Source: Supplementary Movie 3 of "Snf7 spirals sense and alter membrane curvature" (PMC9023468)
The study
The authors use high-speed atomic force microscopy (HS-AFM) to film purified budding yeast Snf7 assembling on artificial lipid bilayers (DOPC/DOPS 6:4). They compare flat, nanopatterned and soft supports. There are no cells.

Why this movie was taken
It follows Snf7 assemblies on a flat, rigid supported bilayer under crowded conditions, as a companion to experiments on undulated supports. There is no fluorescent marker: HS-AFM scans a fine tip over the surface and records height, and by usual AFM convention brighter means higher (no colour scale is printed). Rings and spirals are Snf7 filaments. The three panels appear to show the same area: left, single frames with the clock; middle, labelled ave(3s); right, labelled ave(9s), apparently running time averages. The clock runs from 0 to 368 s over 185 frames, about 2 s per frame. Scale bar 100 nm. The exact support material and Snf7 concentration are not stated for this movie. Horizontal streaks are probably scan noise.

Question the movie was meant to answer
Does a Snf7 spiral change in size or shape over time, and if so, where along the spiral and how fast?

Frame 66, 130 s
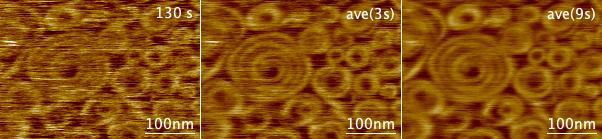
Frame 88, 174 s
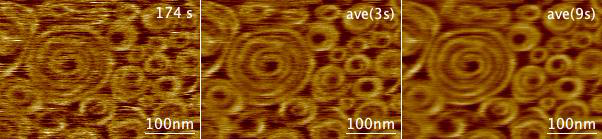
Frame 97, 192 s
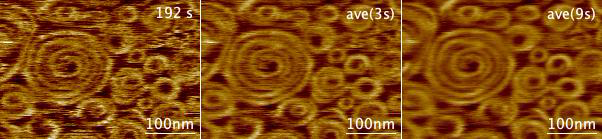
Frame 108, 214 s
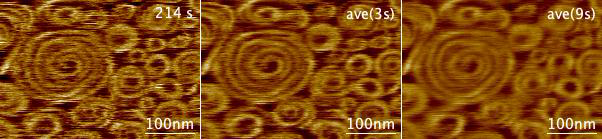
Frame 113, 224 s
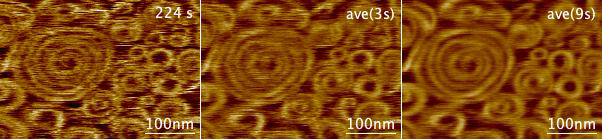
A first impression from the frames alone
A tiny ring lasts about two minutes, disappears, and the adjacent bright ring becomes wider. Seen: a ring about 20-25 nm across sits against the bright ring in most close-ups from 126 s to 252 s and is faint by 262 s. At 272-284 s the bright ring has strand-like extensions toward the large spiral side, including a thin tail at 282 s. By 304-338 s the tiny ring is gone and the bright ring is larger, roughly 60 nm against roughly 50 nm at 248 s. A second tiny ring above it is also lost by about 298 s. Inference: the tiny ring may have opened and joined the bright ring. Its contour (about 70 nm for a 22 nm ring) is more than enough to account for a 10 nm gain in diameter. Its long survival is also notable, because it is bent more tightly than the other assemblies. If confirmed, this is coalescence rather than growth from solution.

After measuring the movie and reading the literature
A bridged small protein ring vanishes, neighbour widens
In one event in one movie, a tiny Snf7 ring bridged to a larger ring for about 20 seconds vanished between two scans, and the larger ring opened into a wider hook over the next seconds; one filament may have been taken up by the other, but that was not seen directly.

Of four small Snf7 rings lost in this part of the movie, one was followed at once by a wider neighbour. The tests that would prove a merger are missing or went against it: contour length was not conserved in a noisy skeleton measure, no scan shows the ring opening, and washout was not done.

The tiny ring the reader saw is real. At a fixed site it beats nearly all random sites in most samples from 116 to 248 s and is gone by 260 s. Its 10-12 nm radius is like the inner turns of ordinary spirals on mica, and long-lived stunted rings are in the paper, so its survival is not remarkable.

The link to the wider ring was mistimed. When the tiny ring faded, the bright ring stayed near 20 nm radius. The small ring above went at about 264 s, again with no widening. The bright ring then jumped some 17 nm, and by 272 s a small ring stood about 24 nm left of the old site. Whether it is the old ring pushed aside, the upper ring or a new one cannot be told.

This second ring is the case worth keeping. A ridge joined it to the bright ring in eleven raw scans, while the gap on the same rows beyond was dark, so streaks do not explain it. It vanished between the scans at 294 and 296 s. The bright ring gained signal gradually to 304 s and its radius rose from 18-19 to 25 nm. None of 3,696 random mask pairs showed both changes; the radius step was the largest of four rings. The result is a hook, brightest toward the lost ring.

Uptake is the leading reading, at about 45%, and fits the preferred radius near 27-30 nm. Close behind, at 35%, the small ring came apart and the bright ring uncoiled into the space. Three facts favour that: the loss was abrupt but the gain gradual, the summed signal dipped between, and a lower tiny ring vanished without its fitted neighbour widening. I had leaned on a constant summed signal; the null shows that 71% of random pairs pass it, so it proves little. A doublet reeling in its small lobe would look the same as uptake.

What is seen is a bridge, a sudden loss and a widening. Filament continuity and cause are inferred. The paper shows a spiral feeding a new sister, not this reverse, and its figure from this movie ends at 244 s. Five other movies, sampled by eye, gave no second case.

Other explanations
(1) The small ring came apart or left, and the bright ring uncoiled into the vacated space using its own overlapping turns: about 35%. For: abrupt loss, gradual gain and dip in the sum; the ring at (147,102) went with no widening of the ring at (167,87) (18.8 to 18.4 nm); the bright ring's right side was broad beforehand. Against: bridge, and brightness gained on the side of the lost ring. 
(2) A lopsided doublet, one double-ended filament all along, reeled in its small lobe: about 15%. For: doublets are the rule in the paper's uncrowded samples and their links are said to be lost from view when crowded. Against: no link resolved before 268 s. 
(3) Dissolution plus growth from solution: about 4%. Radius was flat for a minute before and rose within seconds. 
(4) Scan or flattening artefact for the whole change: about 1%, since it lasts 40 s or more. Tip-assisted pushing or breakage as a trigger, mainly at 264-270 s, is not excluded.

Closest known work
PMC9023468 (source, opened) is nearest: filament passes between linked sub-spirals in doublets, relieving bending stress. Same: linked pair and redistribution. Differs: uncrowded, far larger spirals, new spirals born rather than a small one lost. Left as new: one possible case of the reverse, in a crowded field. 
PMC11919738 (Vipp1, ESCRT-III relative; passages opened): dynamic spirals and rings; filaments merge laterally into sheets; no ring-into-ring uptake in the passages read. 
PMC7914567 (FtsZ HS-AFM): seen only in search, not opened. 
Two Snf7 papers I recall (2015 loaded spring; 2017 Vps4 turnover) could not be read: the id tried for the first was not in the open collection, and the search did not return the second. An earlier sighting is therefore not ruled out.

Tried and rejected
Best-in-window ring search scored 2.3-4.2 s.d. even with no ring visible; replaced by fixed sites with a random-site null. Skeleton length as contour test: not conserved, and noisy (unchanged control ring 137-172 nm). Near-constant summed signal as proof of transfer: dropped after the null (71% of random pairs pass) and the lower-ring control. Widening tied to the first tiny-ring or upper-ring loss: rejected on timing. Streaks as source of the bridge: rejected by the dark same-row gap. 'Unusually tight curvature': rejected by the inner radii in Fig. 7b.

